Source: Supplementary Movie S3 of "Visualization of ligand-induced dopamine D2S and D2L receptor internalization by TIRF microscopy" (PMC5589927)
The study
The authors use fluorescent agonists and antagonists with TIRF microscopy, which lights only about the first 100 nm of the cell next to the glass, to follow the short (D2S) and long (D2L) forms of the dopamine D2 receptor in living CHO cells.

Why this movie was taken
It is part of testing a chemical treatment in living cells. A single CHO cell stably expressing D2S was incubated for 1 h at 37 °C with 10 nM of agonist 2b, which carries the dye Cy3B (shown in grey; bright means fluorescent ligand), then washed. Panel (a), left: before treatment. Panel (b), right: the cell after 5 min in 30 mM sodium borohydride (NaBH4), which turns Cy3B into a non-fluorescent form and, being highly polar, is not expected to cross the cell membrane. The two recordings were made one after the other and are played side by side. First 30 frames, 50 ms exposure, 19.32 frames per second, about 1.5 s, filmed at room temperature. Scale bar 10 µm. Whether both panels have the same brightness scaling is not stated.

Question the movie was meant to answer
How do the amount, distribution and motion of the ligand fluorescence compare before and after NaBH4 treatment?

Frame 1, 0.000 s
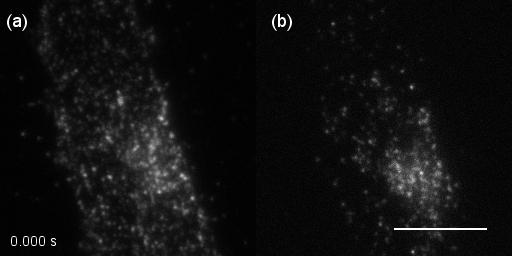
The ventral membrane of this CHO cell carries D2S, a Gi/o-coupled receptor that inhibits adenylyl cyclase when dopamine or an agonist binds. In other work, agonist-occupied D2 receptors can be phosphorylated, recruit arrestin and enter endosomes, so after 1 h at 37 °C Cy3B-labelled 2b could sit on surface receptors, in vesicles just beneath them, or both. TIRF excites both pools. Borohydride should separate them, silencing dye exposed to the medium and sparing dye enclosed by membrane.

Before treatment, 2b puncta cover the whole cell footprint and line its margins, with a denser, hazier cluster toward one side. The few spots on bare glass are probably nonspecifically stuck ligand. After NaBH4, the same cell has lost most puncta from its outlying regions, while many remain in the cluster. That fits a largely surface-exposed pool over the footprint and a protected, probably endosomal pool concentrated where vesicles gather, its haze perhaps coming from slightly deeper compartments.

Bleaching during the first recording, ligand dissociation or continued uptake could also contribute, and incomplete reduction could leave some surface dye bright. With brightness scaling unstated, the changed distribution is safer evidence than intensity. One frame cannot show mobility, the next test: surface receptors should diffuse laterally, whereas vesicles may jiggle, stay tethered or run along microtubules.

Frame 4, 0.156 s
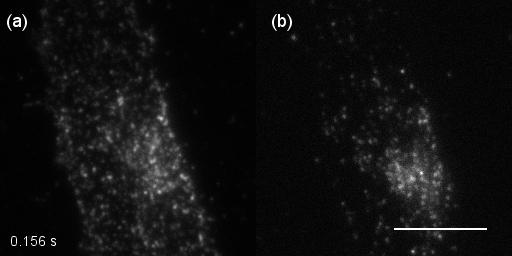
The ligand-bearing structures mostly hold their positions over these three frame intervals, while fainter signal around them rearranges. Before treatment, many of the brighter 2b puncta, including those along the cell margin and several isolated ones, stay within about a spot width, whereas dim spots between them change too much to follow with confidence. The steady puncta are probably receptor clusters, confined receptors or tethered vesicles; the dim ones may be single D2S–ligand complexes diffusing, although blinking in a crowded field would look similar. A membrane receptor diffusing at about 0.1 µm²/s, near the value measured for D2S in CHO cells at 37 °C (PMC5913388), would move only some 0.25 µm in this time, so short-term stillness does not identify vesicles.

After NaBH4, the central cluster and many outlying puncta also persist in place. One dim punctum on the thinned side of the footprint has shifted about 0.3 µm along the cell's long axis, still too little to tell transport from diffusion. Total ligand signal is essentially unchanged in both recordings, so bleaching is not yet visible. A few spots on bare glass appear or vanish, suggesting residual ligand landing or leaving, or dye blinking.

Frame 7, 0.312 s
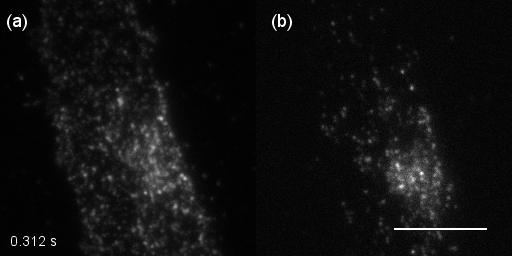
A ligand carrier in the treated cell has begun to move along a line while the larger assemblies hold their places. The dim punctum on the thinned side of the footprint has now gone about 0.5 µm from its first position, always along the cell's long axis. Motor-driven transport of an enclosed carrier would give such steady progress; random diffusion could still cover this distance, so longer tracking must decide.

Before treatment, the paired puncta at the margin, the compact group inside the cell and several isolated spots can be matched throughout. The footprint loses about 2% of its light, almost all in one interval. Loss of light without matching displacement fits Cy3B bleaching or a small illumination change better than receptor departure or endocytosis, which normally takes much longer than 0.16 s. TIRF excites dye at the ventral membrane more strongly than dye in deeper vesicles, so bleaching could by itself favour survival of a deeper pool and partly mimic borohydride protection.

After NaBH4, the clustered pool shows no comparable decline, and its brightest puncta stay within about a spot width, as tethered or crowded vesicles might. A spot on bare glass beside each cell shows or vanishes within a frame or two, consistent with blinking, bleaching or brief ligand contact.

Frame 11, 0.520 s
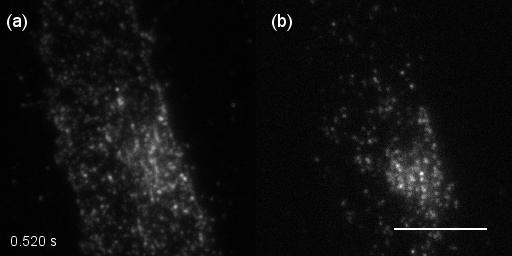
The protected ligand pool behaves mainly as a set of anchored structures surrounded by more changeable signal. After NaBH4, the three brightest puncta in the cluster stay within about a spot width for the whole 0.21 s, as do several groups outside it. Between and below them, weaker puncta come into view, some forming a short row by the last frame. These could be small vesicles shifting depth in the evanescent field or moving among crowded neighbours, but dye blinking is not excluded. The punctum travelling along the thinned side advances a little further, then fades almost to background by 0.468 s; a few dyes entering a dark state, or a carrier leaving the evanescent field, would explain that.

Before treatment, the marginal puncta and bright internal group also persist. Short linear streaks emerge inside the dense region in the last frame, possibly aligned vesicles or motion during the exposure, though one frame cannot establish microtubule transport. Most carriers are still in both recordings, so immobility alone cannot identify endosomes; the surviving distribution remains the stronger evidence for borohydride protection.

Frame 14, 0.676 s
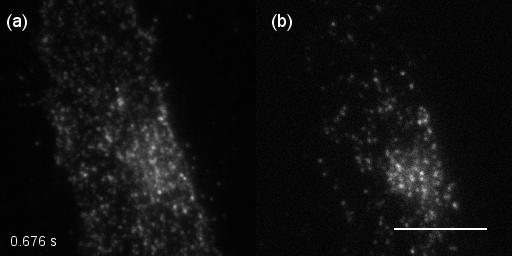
The borohydride-resistant ligand in the cluster stays confined, while a travelling carrier on the thinned side comes back into view. In the treated cell's cluster, two puncta about 0.6 µm apart keep their spacing throughout these 0.16 s, although the brighter one fades toward its partner's level. An elongated punctum nearby also stays put; it could be a tubular endosome or two unresolved vesicles. Such stability fits tethered or crowded compartments, but confined surface receptors escaping reduction would look similar. The travelling punctum is visible again by 0.624 s, further along the same line, so it is probably the same carrier, about 1 µm from where it started.

At the treated cell's margin, a small arc of puncta persists while its members change brightness. Further along the margin, beside the cluster, a dim spot about doubles in brightness and shifts slightly, as a carrier arriving at the glass or ligand gathering there might.

Before treatment, the streaks in the dense region weaken and partly break into spots, so aligned vesicles or motion are less likely. The footprint holds its brightness, so bleaching is slow on this timescale. An isolated spot on bare glass disappears between successive frames, as expected for one or a few dyes bleaching, blinking or detaching.

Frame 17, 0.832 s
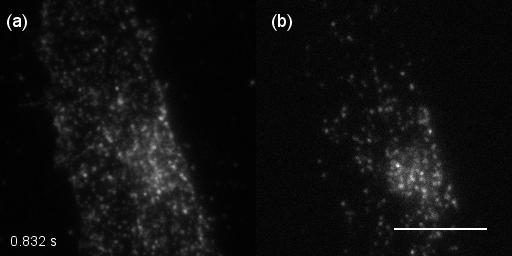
A ligand-bearing structure at the treated cell's margin stretches along the edge, the clearest change of shape so far. The punctum beside the cluster that had brightened lengthens by 0.728 s into a streak of roughly 1 µm, and by 0.832 s its light gathers toward the inner end. An endosomal tubule being drawn out, or two carriers separating along one track, would look like this; ligand diffusing along a narrow membrane edge is possible. On the thinned side, the travelling punctum keeps to its line and is now about 1.5 µm from its starting point, further than diffusion near 0.1 µm²/s would usually carry a receptor (about 0.6 µm in 0.83 s). Motor transport of an enclosed carrier is the likelier reading.

The lower members of the marginal arc dim in place, and the cluster as a whole only returns to its starting brightness after a small rise, so bleaching of the protected pool is not shown. The spot just below the arc fades, then brightens again in place, as flicker or small depth shifts would produce. The cluster's strongest punctum and the close pair hold their positions.

Before treatment, the footprint dims barely, while its brighter marginal and internal groups persist. A spot newly seen on bare glass in the last frame may be brief ligand contact or a dye recovering from a dark state.

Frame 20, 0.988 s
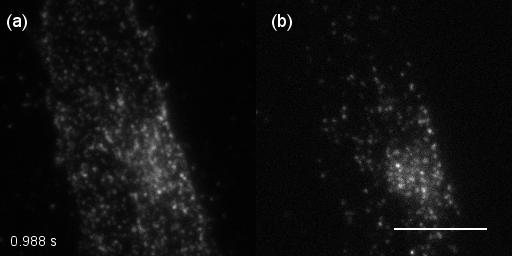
Several ligand carriers move along lines in both recordings. At the treated cell's margin, the stretched structure resolves by 0.884 s into two puncta about 1.2 µm apart: the outer one fades over the next intervals, while the inner one advances along the edge toward a stationary neighbour. That resembles a tubule dividing or two carriers parting, though a second punctum entering the evanescent field would look similar. In the thinned upper footprint, another punctum slides sideways toward a short row of spots at about 2 µm/s, and the long-distance carrier continues on its line. Such speeds fit microtubule motors; in HeLa cells at 37 °C, long endosome movements run at 1–2 µm/s (PMC3167862).

Before treatment, a dim punctum near the margin covers about 0.8 µm in the 0.26 s ending at 0.988 s, so moving carriers are present without borohydride too. A short rod roughly 1 µm long stays beside the dense region, perhaps a tubular endosome, receptors along a membrane fold, or two unresolved puncta. The untreated footprint is otherwise steady in brightness.

After NaBH4, the cluster's strongest punctum weakens and recovers in place, and a punctum low in the cell brightens early and stays bright, as a carrier rising toward the glass or a dye leaving a dark state might.

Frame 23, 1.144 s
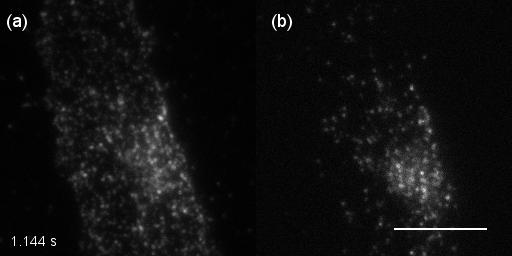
A moving ligand carrier reaches a stationary one at the treated cell's margin. The inner punctum released from the stretched structure closes the last half micrometre by about 1.092 s, and the punctum it joins brightens by nearly half over the interval. Having covered about 1 µm in 0.4 s, it may have docked or fused with another endosome, or merely come too close to resolve. The sideways-moving punctum likewise ends its path in the short row of the upper footprint, and the long-distance carrier slows near the end of its line.

Before treatment, the lower member of the marginal pair sharpens into a compact bright punctum by 1.092 s and stays bright, while its neighbour along the edge remains distinct. The pair therefore did not merge; the gain could be dye recovering, a receptor joining the cluster or a carrier nearing the glass. The short rod persists in place, and the footprint dims only slightly.

After NaBH4, the cluster's strongest punctum fades over the last two intervals until it barely exceeds its neighbours, and the low punctum that had stayed bright also drops, neither with a matching displacement. Bleaching or slight sinking in the evanescent field would both fit. The cluster itself keeps its place, so most of the protected pool remains localised while a few carriers travel.

Beside the untreated cell, a spot on bare glass lasts one frame, consistent with brief ligand contact or blinking.

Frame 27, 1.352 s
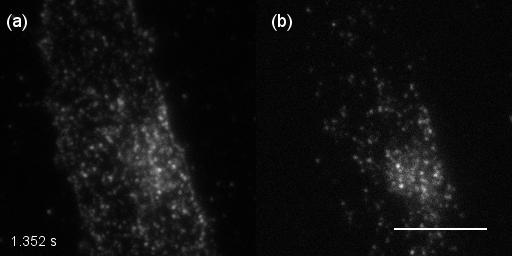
The long-distance carrier in the treated cell reverses direction. Having travelled about 1.9 µm along one line in roughly 1.2 s (mean 1.7 µm/s), it turns at about 1.196 s and has come back some 0.4 µm by 1.352 s. Straight progress followed by a reversal near the same line is what a vesicle carried on a microtubule by opposing motors does, and it is hard to obtain from a receptor diffusing in the membrane. This is good evidence that some borohydride-resistant ligand is inside a moving carrier, although no motor or track is labelled.

Before treatment, the lower marginal punctum loses its prominence within one interval, and several spots of similar brightness then line that stretch of edge. Its earlier gain was therefore transient, which favours dye fluctuation or a brief depth change over stable receptor recruitment. Inside the dense region, a weak spot brightens steadily in place up to 1.352 s, as a carrier nearing the glass or several receptors gathering might. The short rod persists.

After NaBH4, the resistant cluster stays put but changes its brightest members: two puncta on its inner side stand out by 1.352 s. The low punctum that had dropped brightens again by 1.248 s, so bleaching alone cannot explain its dimming. This flicker in place fits tethered vesicles bobbing in the evanescent field, though dye blinking would look similar.

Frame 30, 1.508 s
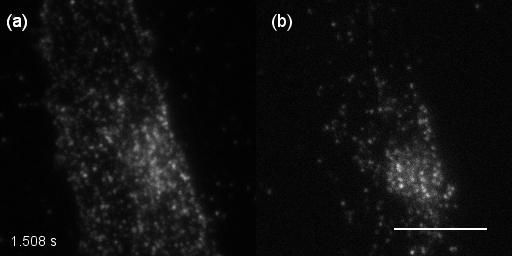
Most ligand assemblies end the recording about where they began, while the long-distance carrier in the treated cell keeps returning, about 0.9 µm back from its turning point by 1.508 s. Its return is at least as fast as its outward run, as expected of active transport rather than drift.

Before treatment, the strongest punctum in the dense region fades in place, while the short rod and several marginal groups keep their positions. The footprint loses about 3% of its light in these three intervals, the largest drop so far, most simply bleaching although a small illumination or focus change is possible.

After NaBH4, the resistant cluster holds its outline without net loss of light, and a small group at the cell edge beside it brightens by 1.508 s, as carriers nearing the glass or recovering dyes might. A faint line of spots also shows in the thinned upper footprint in the last frames, perhaps ligand along a membrane fold or cytoskeletal track.

Over 1.5 s, borohydride's clearest correlate is a sparser outer footprint with a retained cluster, fitting loss of surface signal and protection of internalised ligand. The directed runs of surviving puncta strengthen that reading. Typical short-range motion is still similar in both recordings, so most individual puncta cannot be assigned to a pool; an untreated repeat recording and an endosomal marker would help.

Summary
D2S is a Gi/o-coupled dopamine receptor. In other work, agonist-occupied D2 receptors recruit arrestin and enter endosomes (PMC10095578), so after 1 h at 37 °C the 2b ligand may lie on the ventral surface, in shallow vesicles, or both. Borohydride should darken exposed dye and spare enclosed dye. Before treatment, 2b puncta filled the footprint and its margins, with a hazier, denser region inside. After treatment, the outer footprint was sparse, but a dense cluster remained in roughly the matching region. Both patterns held from 0.000 to 1.508 s. The untreated footprint lost about 9% of its light, with a small step by 0.208 s and its largest fall after 1.352 s, probably through bleaching; the treated cluster showed no net loss. Most bright assemblies stayed within about a spot width, flickering in place. A minority moved along lines. In the treated cell one punctum ran about 1.9 µm at 1.7 µm/s and turned back at about 1.196 s; another structure at the margin stretched, resolved into two puncta by 0.884 s, and sent one about 1 µm along the edge to a stationary neighbour by about 1.092 s. Shorter runs occurred before treatment too. Motor-driven endosomes are the likeliest carriers. No internalisation step was seen.

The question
The movie answers partly. For amount and distribution, 0.000 and 1.508 s in both panels show a retained inner cluster and at most about half as many puncta in the outer footprint after NaBH4. The treated panel has about twice the background level and noise, which hints that it is displayed with more gain and that the real loss is larger. Spots on bare glass, where dye is exposed, fall from about eleven per frame to about one, as effective reduction predicts. This supports a largely exposed pool and a protected, probably internalised pool. The protected fraction cannot be measured, because scaling is unstated and bleaching, dissociation, washing or continued uptake between recordings may contribute. For motion, typical short-range displacement is similar in both conditions, and directed runs occur in both. The 1.9 µm run and its reversal after treatment are hard to explain by receptor diffusion, reported near 0.1 µm²/s for D2S in CHO cells (PMC5913388), and fit enclosed ligand. Crowding hides weak runs before treatment, and 1.5 s is short. One cell without an untreated repeat cannot establish cause.

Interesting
1. The resistant cluster occupies roughly the cell region that was already dense and hazy before treatment. The ligand may be gathering in a recycling or sorting compartment near the ventral membrane. Confidence is moderate for the matching location and low for compartment identity. Test: Rab5, Rab11 and LAMP1 markers, with dynamin inhibition.

2. Some outlying survivors move like transported vesicles: a run with a reversal, a sideways run into a row of spots, and a marginal structure that stretches and seems to divide. Long endosome movements in HeLa cells run at 1–2 µm/s and occasionally reverse (PMC3167862). I am fairly confident of the movements, moderately confident that they are motor-driven, and unsure whether the marginal event is tubule fission or two carriers parting. Still puncta could be tethered endosomes or surface ligand that escaped reduction in narrow clefts. Test: a microtubule marker, nocodazole, and cells labelled at 4 °C to block uptake.

3. The few spots still seen on bare glass beside the treated cell, including one that flickers at the same place from 1.196 to 1.508 s, should carry exposed dye. Reduction may be slightly incomplete, reduced dye may reoxidise, or ligand may be leaving the cell and landing. I am fairly sure the spots are real but unsure of their cause. Test: cell-free glass with bound ligand, treated and filmed identically.

